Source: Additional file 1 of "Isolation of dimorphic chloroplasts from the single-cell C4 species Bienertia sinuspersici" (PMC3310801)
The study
Leaf chlorenchyma cells of this plant hold two kinds of chloroplast in one cell. Central chloroplasts are packed in a ball, the central cytoplasmic compartment; peripheral chloroplasts lie in a thin cytoplasmic layer at the cell edge; a large vacuole lies between. The authors remove the cell wall with cellulase to make protoplasts, and test osmotic treatments as a way to separate the two kinds.

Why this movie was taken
It is one of three time-lapse movies at different final sucrose concentrations (0.1, 0.2 and 0.5 M). Here the medium is diluted from 0.7 M to 0.1 M sucrose, the lowest of the three, as printed on the frames. Single panel, colour transmitted-light view of an isolated protoplast with no fluorescent marker; green is the natural colour of chloroplasts. The printed clock runs from 00:10.00 to 00:25.50, read as seconds; its zero is presumably the dilution, but this is not stated. No scale bar in the frames.

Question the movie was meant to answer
How do the protoplast, its vacuole and its two groups of chloroplasts respond to this dilution, and when?

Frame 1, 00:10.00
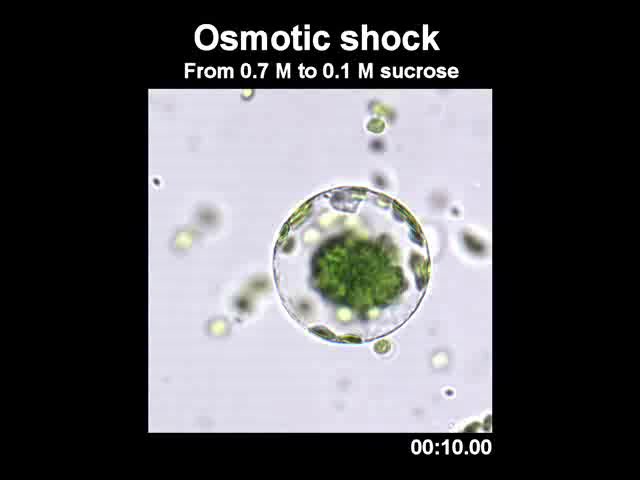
This protoplast is a complete C4 photosynthetic system in one cell, now without the wall that would resist swelling. In intact *Bienertia* cells, work on the pathway shows that PEP carboxylase in the outer cytoplasm fixes carbon into C4 acids, with peripheral chloroplasts regenerating PEP. The acids move through cytoplasmic channels across the vacuole to the central compartment, where mitochondria release CO2 for Rubisco in the central chloroplasts. Diluting the sucrose makes water flow inward, mostly into the vacuole. Plasma membrane and tonoplast stretch only a few percent before they need extra membrane or tear, so the test is which barrier fails and whether the two chloroplast groups come apart.

At 10 s the cell is still intact. Its boundary is smooth, round and unbroken, as expected of a turgid or swelling protoplast, though one frame cannot show whether it is already enlarging. Lens-shaped peripheral chloroplasts lie flat against the edge, the central chloroplasts form a compact ball, and the clear vacuole separates them. Pale spots over the vacuole are probably out-of-focus peripheral chloroplasts, and the colourless granular mass at the margin is thicker cytoplasm, perhaps with the nucleus. Loose chloroplasts outside probably came from cells already broken.

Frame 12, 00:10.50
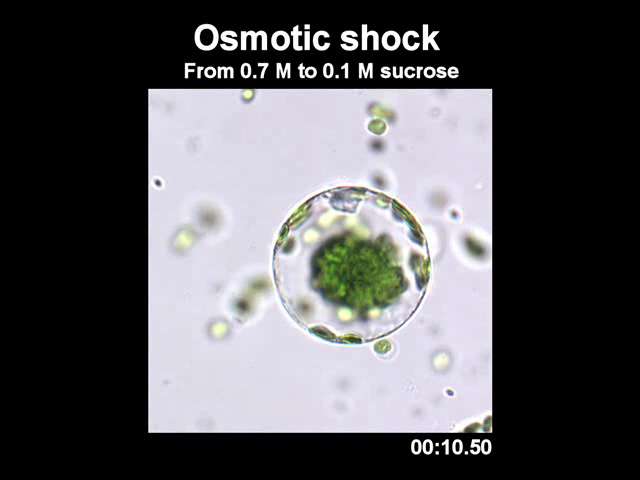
The protoplast holds its volume over this half second. Its outline has the same diameter to within about one percent, and the boundary stays smooth and closed, so neither plasma membrane nor tonoplast has visibly failed. The peripheral chloroplasts keep their places in the thin outer cytoplasm, and the central chloroplasts remain one compact ball across an equally wide vacuole.

That does not mean water is not entering. For a cell this large, a moderately water-permeable membrane would probably let the radius grow only about a percent or less in this time, too little to see here. Alternatively, the sucrose right around the cell may not yet be fully diluted.

A loose chloroplast just outside the cell sits within a thin, clear, rounded outline. This could be a swollen envelope or a vesicle of membrane from a broken cell; the outline was already faintly present at 10 s, so it is not a new response.

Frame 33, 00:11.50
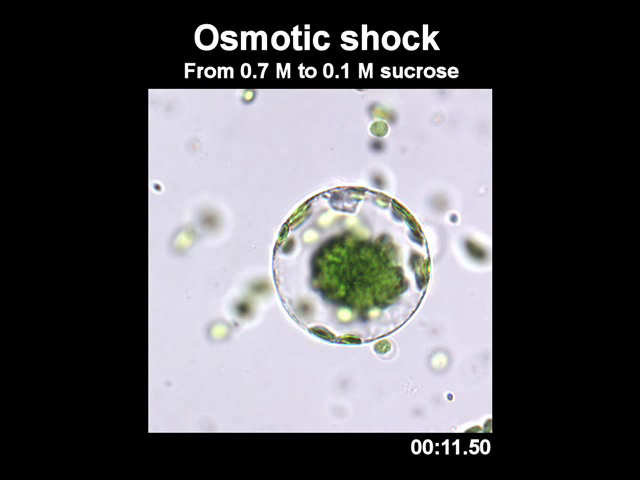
The protoplast still shows no osmotic response. Its diameter is the same to within about a percent, now over 1.5 s since the first frame, so its volume has risen by no more than about 3%. With the full 0.6 M step acting across the plasma membrane, a very water-permeable cell would probably have swelled visibly by now. Either this membrane passes water slowly, or the sucrose beside the cell has not yet fallen far; the movie cannot separate these.

Small free particles on different sides of the cell drift together by a short distance, which suggests the medium is flowing gently, so mixing may be under way. The cell does not move with them and is probably settled. Inside, the central chloroplasts stay in one ball and the peripheral chloroplasts keep their places, with no sign that tonoplast or plasma membrane has failed. One loose chloroplast looks rounder, but it also shifted and probably turned rather than swelled.

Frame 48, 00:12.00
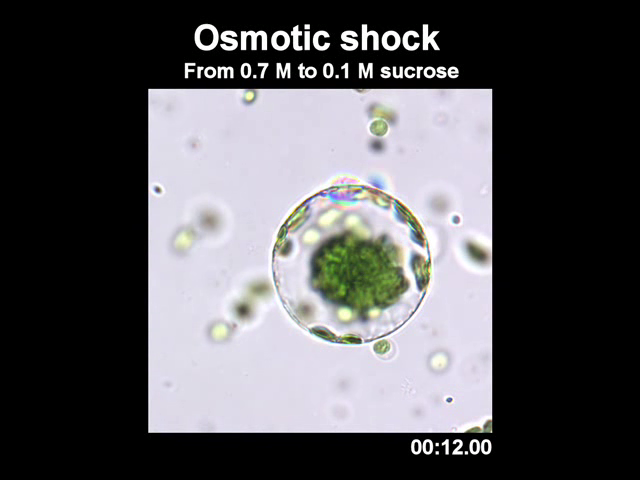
The protoplast shows its first abrupt response, at the margin where the granular cytoplasm sat. That mass is being pressed flat against the boundary, while a clear dome rises outside the outline directly over it. The camera seems to take its colours in turn, and from one to the next the mass thins and the dome grows, so the event is in progress. The dark outline still runs unbroken beneath the dome.

The dome is most simply a bleb, plasma membrane lifting off its cytoplasm under internal pressure. A weak spot or small tear letting cytosol out would look similar, so rupture is not yet shown. A blurred body just outside is displaced at the same moment, as if pushed by outflow.

The tension was reached with little swelling, since the diameter has grown by less than about 1%. Peripheral chloroplasts on one side of the mass have shifted slightly along the edge, away from it, so the outer cytoplasm there may already be starting to give. The central chloroplasts remain a compact, unmoved ball, and the clear vacuole space persists, so the tonoplast has not visibly collapsed.

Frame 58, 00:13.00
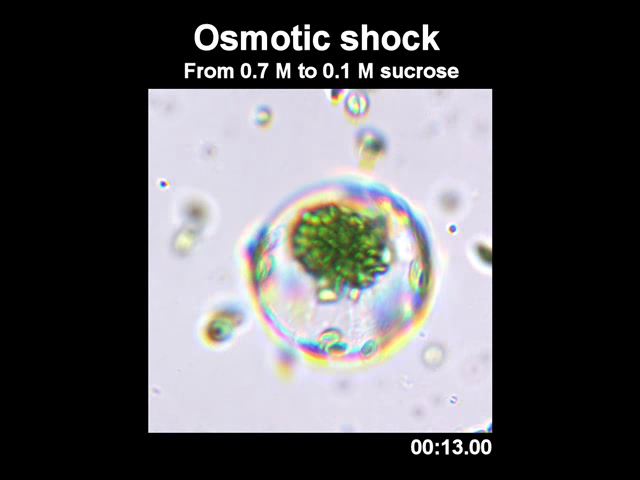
The outer cytoplasm has parted and the protoplast is now enlarging quickly. By 12.5 s a stretch of boundary beside the flattened granular mass and its dome had lost its dark lining and was down to a faint line, and the peripheral chloroplasts that lay there had slid along the edge away from it. By 13 s this bare stretch is wider, very roughly a fifth of the outline. Torn plasma membrane retracting with its cytoplasm is the likely cause, leaving the tonoplast to hold the contents; stretching thin without a tear cannot be excluded.

The diameter grew about 4 to 5% by 12.5 s and about 13 to 16% by 13 s, where motion blurs the edge. If the cell stayed spherical, that is about half again its volume. Sudden osmotic inflow is likely, with diluted medium finally reaching it. An intact plasma membrane would need about a third more area, so a tonoplast bulging out behind a torn one fits better, though reserve membrane or flattening of the cell could contribute.

The central chloroplasts move together toward the opened margin, their ball unchanged in size, so they are still held to one another while their suspension in the vacuole gives way or stretches. Some peripheral chloroplasts look rounder, perhaps only turned face-on. Nearby loose chloroplasts are displaced, consistent with flow.

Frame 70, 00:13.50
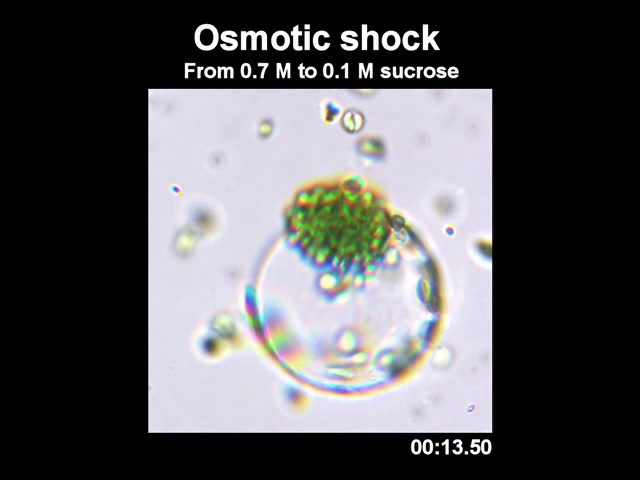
The protoplast is expelling its central compartment through the side where the outer cytoplasm had parted. A plasma-membrane tear there is now more likely, because the ball of central chloroplasts bulges past the rounded outline with no membrane resolved over its outer face. A thin stretched membrane or bleb over the ball, or overlap in depth, cannot be excluded.

The ball moved outward while the vacuole shifted the opposite way, as if the two were being pushed apart. The vacuole stays round and clear and its outline is about 7% wider, so the tonoplast seems still sealed and is probably now much of the visible boundary. The ball can leave without puncturing the vacuole because it lies on the cytoplasmic side of the tonoplast. The tonoplast that wrapped the ball and lined the channels may also be freed to cover the swelling vacuole, though that is a guess.

The peripheral chloroplasts have slid farther from the exit and lie along the flanks and far side, consistent with torn outer cytoplasm retracting. The central chloroplasts still cohere. A few chloroplasts look rounder, from swelling or turning.

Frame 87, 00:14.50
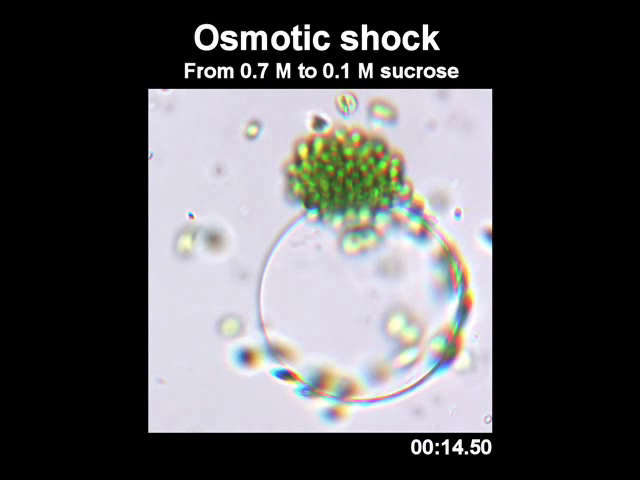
The central compartment has now come almost entirely out of the protoplast, while the vacuole stays sealed. Its ball of chloroplasts has moved outward by about half its own diameter at a fairly steady pace, and now rests on the vacuole's surface by its inner face, with chloroplast-bearing cytoplasm still running from one shoulder.

The plasma-membrane tear is better supported. One flank is bare down to a single thin, smooth line, and the peripheral chloroplasts that lay there have slid toward the far side, quickly at first and then more slowly. Several now protrude beyond that line with no membrane resolved over them, so it is probably the tonoplast, with torn outer cytoplasm retracting across it. The vacuole is still perhaps 5% wider, consistent with continued water entry.

The ball is broader and flatter, and its chloroplasts are easier to tell apart. It may be loosening or pressed against the vacuole, though turning or focus could contribute. It has not dispersed, so whatever binds the central chloroplasts, probably cytoskeleton, still holds outside the cell.

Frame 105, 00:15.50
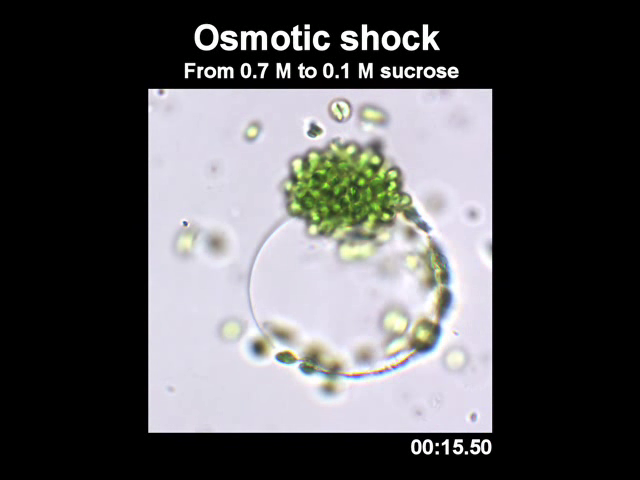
The vacuole has stopped enlarging and is probably losing sap. Its far side has drawn in and the central compartment has come back toward it, so the clear space between them is about a quarter shorter, while the width first held and then narrowed by a few percent. A sealed vacuole could shorten like this only by deepening out of view or by letting the ball overlap it. A leak through a small tonoplast tear or transient pore fits better, as osmotically stretched lipid vesicles are known to release solute through short-lived pores (PMC4197780), but no opening or jet is visible.

The flank carrying peripheral chloroplasts has become kinked and beaded, as expected if tension has fallen and cytoplasmic remnants now pull on the membrane. The bare flank stays smooth and continuous, so this is partial deflation rather than collapse.

The central chloroplasts have reversed direction as one ball, recovering about a third of their last outward step. A free chloroplast just beyond them moves the same way by less, so flow explains only part. Cytoplasm still ties them to the peripheral chloroplasts at one shoulder, so the two groups are displaced but not separated. The ball's chloroplasts look more distinct, partly because motion fringes have gone; loosening is not established.

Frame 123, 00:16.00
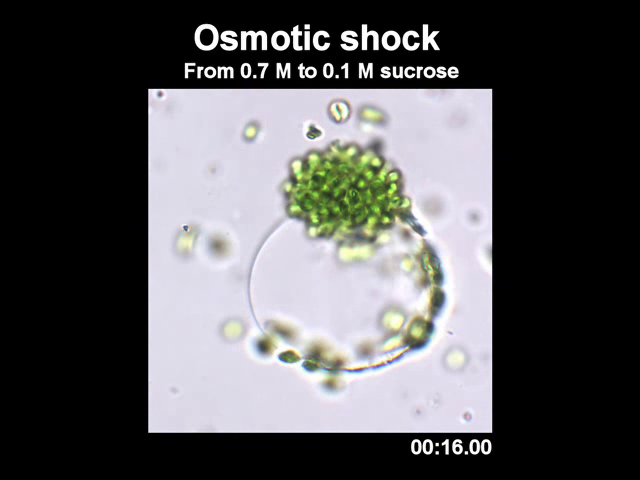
The vacuole keeps deflating, now mainly on the side that carries the peripheral chloroplasts. That flank and the far side draw in, narrowing the vacuole by roughly 3 to 4%, while the bare flank barely moves. This continued shrinkage strengthens the case for a sap leak: the diluted medium should drive water in, not out. No opening is visible, and deepening out of view remains possible. The bare membrane keeps its smooth curve, so the vacuole probably retains some pressure and the hole is small or intermittent.

The peripheral chloroplasts on the flank and far side move slightly toward one another as their boundary shortens. They are probably carried passively by the retreating membrane, perhaps helped by recoil of the cytoplasm around them. Most free chloroplasts outside shift less, so flow is an unlikely cause.

The central chloroplasts are still settling back toward the vacuole, but only by about 2% of the ball's width, about half their pace of the half second before. They remain one ball of nearly unchanged size. The strand at its shoulder swings inward with the flank but does not break, so the two chloroplast groups remain tethered.

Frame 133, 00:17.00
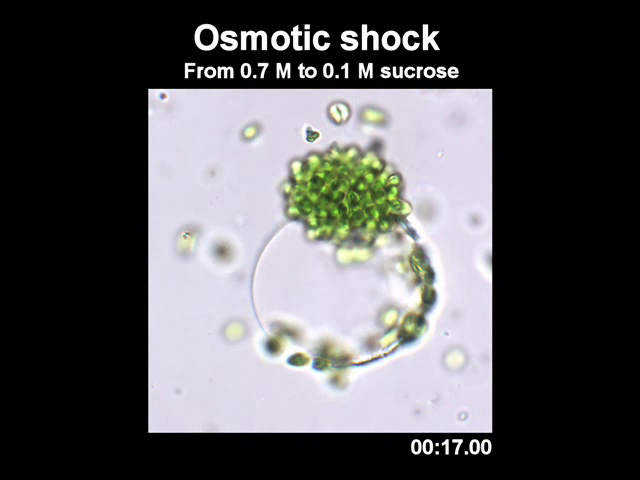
The vacuole goes on deflating, and the loss now shows all round. It narrows by roughly 6% at a fairly steady pace: the chloroplast-bearing flank moves inward most, the far side follows, and the bare flank, nearly still before, draws in slightly. Free chloroplasts near the bare flank drift a little the same way, so flow may add to its shift but cannot explain opposite sides converging. A slow sap leak fits best, though deepening out of view is still possible and no hole is visible.

If the shape is shrinking evenly, the tonoplast has lost about a tenth of its area, more than elastic recoil of stretched lipid should allow. The bare membrane stays smooth, so the surplus is probably gathering in the beaded flank, where peripheral chloroplasts crowd together, or under the ball.

The central chloroplasts settle very slightly further toward the vacuole, ever more slowly, as one compact ball still tethered at the shoulder to the peripheral group.

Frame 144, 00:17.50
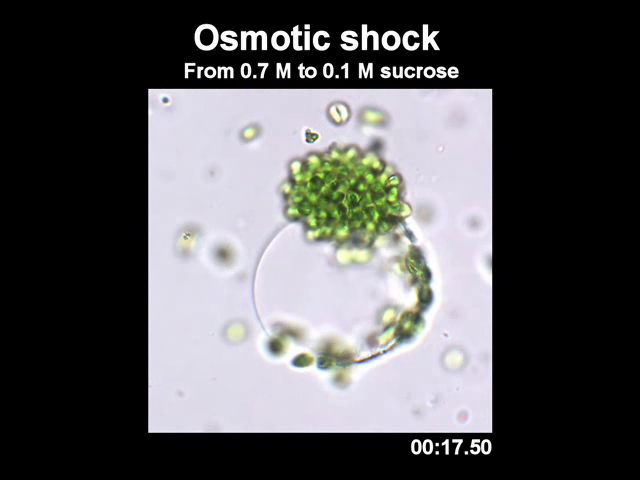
The vacuole keeps deflating at about its earlier pace, narrowing by roughly another 3% in half a second. The loss is still uneven: the beaded, chloroplast-bearing flank retreats most, the far side rises a little, and the bare flank draws in only slightly while keeping its smooth curve. With no pause or re-swelling since the shrinkage began about two seconds ago, the short-lived pore I allowed at 15.5 s looks less likely than a small tear that stays open. Tension from cytoplasmic remnants could help keep it open, but that is a guess, and no hole is resolved. The steady rate argues against a tear that is rapidly widening.

Peripheral chloroplasts on the far side and beaded flank move closer together as their boundary shortens, again as if carried by it. The central chloroplasts stay put as one compact ball, and the shoulder strand swings inward without breaking. Losing vacuole volume therefore brings the two groups slightly nearer rather than separating them.

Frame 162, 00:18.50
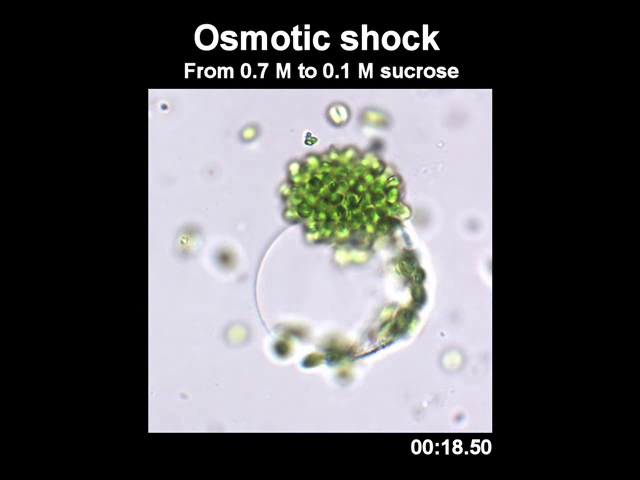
The vacuole goes on losing volume at a similar or slightly slower pace, narrowing by about 5% in this second. A small tear that neither reseals nor widens still fits. Adding up the losses since shrinkage began, its width is down by nearly a fifth; if its depth fell equally, over 40% of its volume has gone.

The shortening is concentrated where cytoplasm coats the membrane. Peripheral chloroplasts at the far side slide along the boundary toward the beaded flank, which itself moves inward, while nearby free chloroplasts barely shift. The bare arc draws in slightly but keeps its smooth curve and nearly its length. Slack tonoplast is therefore probably gathering under the chloroplast-bearing cytoplasm; whether that cytoplasm recoils actively or is just drawn together cannot be told.

The central chloroplasts remain one stationary ball, unchanged in size. The shoulder strand swings further inward unbroken, so the two groups are still tethered.

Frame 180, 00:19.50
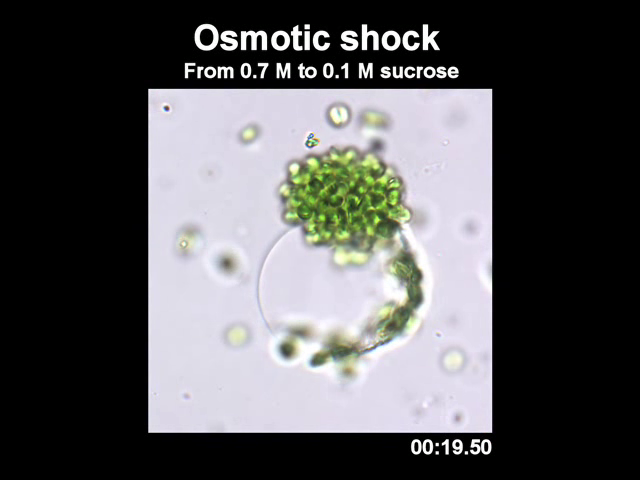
The vacuole keeps losing volume, but more slowly: it narrows by about 3% in this second, against about 5% in the one before, with no sudden step. If sap is leaking through a small tear, the outflow should weaken as membrane tension falls, or the tear may be narrowing; osmotic water entry may also offset more of the loss. These cannot be told apart here. The bare arc still curves smoothly, so the vacuole has not collapsed and probably keeps a little pressure.

At the far side, peripheral chloroplasts slide along the boundary toward the flank that carries the others, moving farther than the flank moves inward. Most nearby free chloroplasts shift much less. The coated boundary is still gathering up, by cytoplasmic recoil or by passive crowding.

The central chloroplasts hold their position as one ball of unchanged width. A few near the shoulder look darker and rounder, but focus or a slight turn could explain this. The shoulder strand still tethers the two groups.

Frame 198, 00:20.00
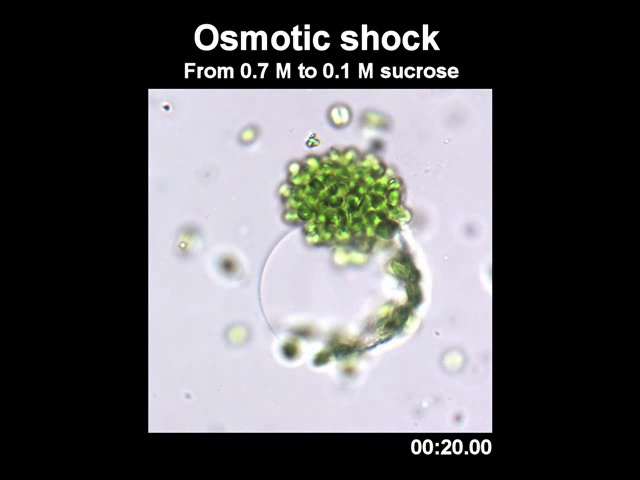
The vacuole is still losing volume, but only slightly: it narrows by roughly 1% in this half second, a rate similar to or a little below the slow pace of the previous second. That fits a leak weakening as the tonoplast's tension falls, although resealing or renewed osmotic water entry would look the same.

The movement has shifted in place. The beaded flank now barely retreats, while the bare arc draws in a little and keeps its smooth curve. The far-side peripheral chloroplasts at the end of that arc slide toward the beaded flank, farther than most nearby free chloroplasts drift, so weak flow explains only part of it. Cytoplasm on the flank may be nearly as compact as it can get, so remaining slack is taken up from the bare side, but that is a guess from a very small change.

The central chloroplasts stay in one stationary ball of unchanged width, and the shoulder strand still ties them to the peripheral group.

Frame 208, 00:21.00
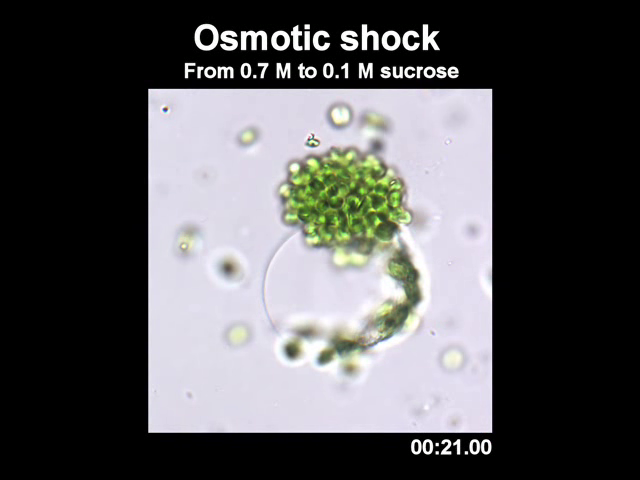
The vacuole is still deflating slowly, by between 3 and 4% of its width over this second. That is close to the pace before 20 s, so the leak has not clearly resealed, and osmotic entry has not overtaken it. Since shrinkage began, the width has fallen by about a quarter; if depth and length followed, nearly 60% of the volume is gone.

Most of the narrowing again comes from the bare side. The tonoplast there moves inward but keeps its smooth curve, while the chloroplast-bearing flank retreats about half as far. This supports the idea that the flank's cytoplasm is nearly fully gathered. The far-side peripheral chloroplasts slide toward that flank, where the granular cytoplasm looks slightly more crumpled, so slack membrane may still be collecting there. Some nearby free chloroplasts drift the same way, but less, so flow could contribute only part.

The central chloroplasts remain one stationary ball, still tethered at the shoulder: expulsion alone has not separated the two groups.

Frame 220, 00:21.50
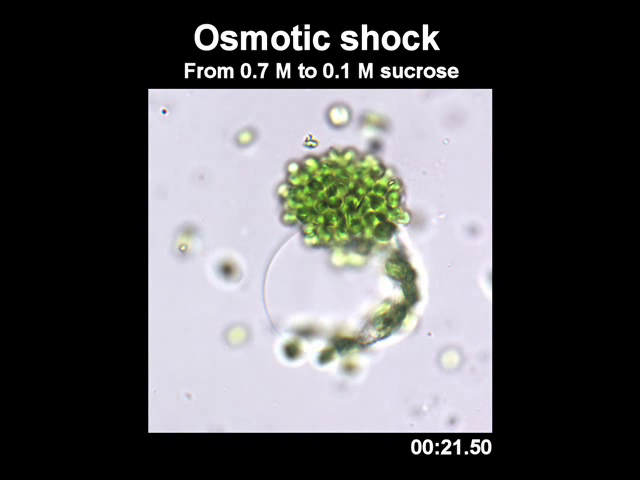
The vacuole is still losing volume slowly, narrowing by roughly 1 to 2% in this half second, close to its recent pace. The leak therefore seems neither fully resealed nor newly widened, and osmotic water entry has not overtaken it.

The whole scene shifts a little in this interval, with the central ball, the free chloroplasts and the vacuole all displaced together, so a small movement of the view or the slide is more likely than flow. Measured against the ball, the bare tonoplast draws in with its curve still smooth and does most of the narrowing, while the chloroplast-bearing flank moves inward only slightly. The far-side peripheral chloroplasts also slide a little toward the flank, so slack membrane is probably still being gathered there.

The central chloroplasts stay one ball of unchanged width, seated on the vacuole and still tethered at the shoulder, with no sign of dispersal.

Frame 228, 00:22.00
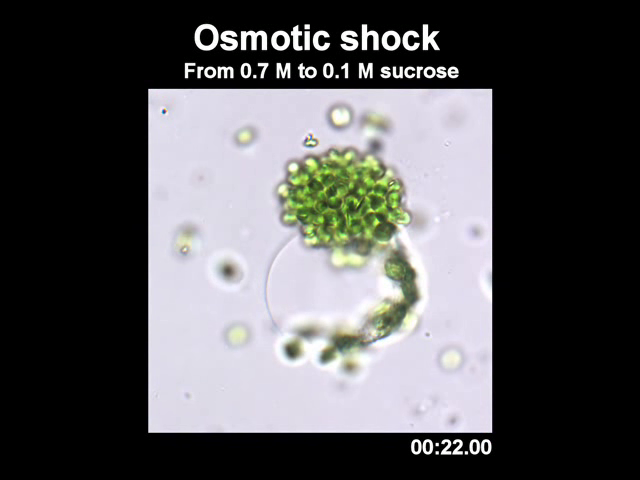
The vacuole is still losing volume, narrowing by roughly 1 to 2% in this half second, at about its recent pace. A weak leak through the tonoplast still fits, although so small a change does not show whether the hole is closing or osmotic entry is offsetting more of the loss.

The narrowing comes mainly from the bare tonoplast, which draws in slightly with its curve still smooth, while the beaded flank almost stays put. The view is steady this time. A free chloroplast beside the bare side drifts the same way by a somewhat smaller distance, so flow may contribute. The far-side peripheral chloroplasts shift at most slightly toward the flank, and the cytoplasm there looks no more crumpled, as expected if it is nearly fully gathered.

The central chloroplasts remain one stationary ball, still tethered at the shoulder to the peripheral group.

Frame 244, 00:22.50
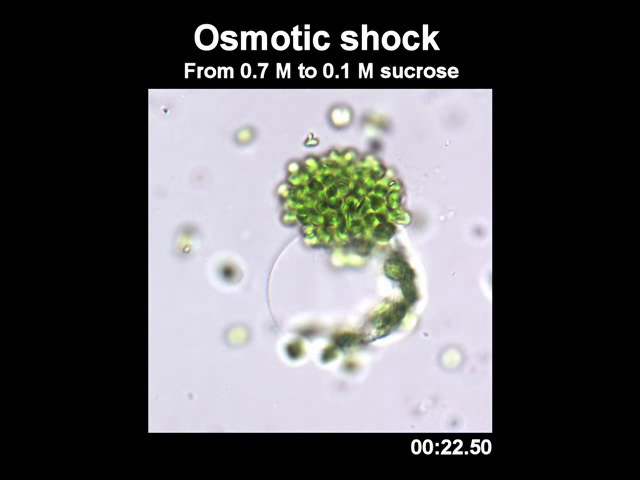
The vacuole is still losing volume at its recent slow pace, narrowing by roughly 1% in this half second. The bare tonoplast again accounts for most of this, drawing in slightly while keeping its smooth curve, and the chloroplast-bearing flank is almost still. Free chloroplasts beside the bare side barely move this time, and the smallest particles drift in mixed directions, so a shared flow explains the retreat less well than it did in the previous interval. A weak leak through the tonoplast still fits, with osmotic entry not yet overtaking it.

The far-side peripheral chloroplasts slide a little toward the flank, by about as much as the bare membrane draws in. They are probably carried by the shortening tonoplast, so the gathering of slack there has not fully stopped.

The central chloroplasts remain one stationary ball of unchanged size, and the shoulder strand still tethers them to the peripheral group.

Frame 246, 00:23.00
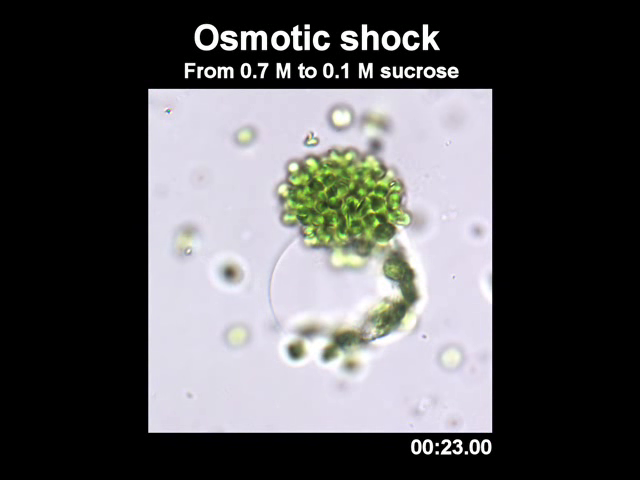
The vacuole is still losing volume at its slow recent pace, narrowing by roughly 1% in this half second. A weak leak through the tonoplast remains the simplest explanation, with osmotic water entry not yet overtaking it. The bare tonoplast again draws in slightly with its curve smooth, while the chloroplast-bearing flank stays put.

Flow is harder to dismiss this time: the nearest free chloroplast beside the bare side moves the same way at least as far, although another a little farther along barely moves and the smallest particles jitter in mixed directions. The steady retreat over several intervals is therefore better evidence for deflation than this single step.

The outermost far-side peripheral chloroplast slides toward the flank by about as much as the bare membrane moves, but its neighbours hardly shift, so little slack is being gathered beyond that end. The central chloroplasts remain one stationary, cohesive ball, still tethered at the shoulder.

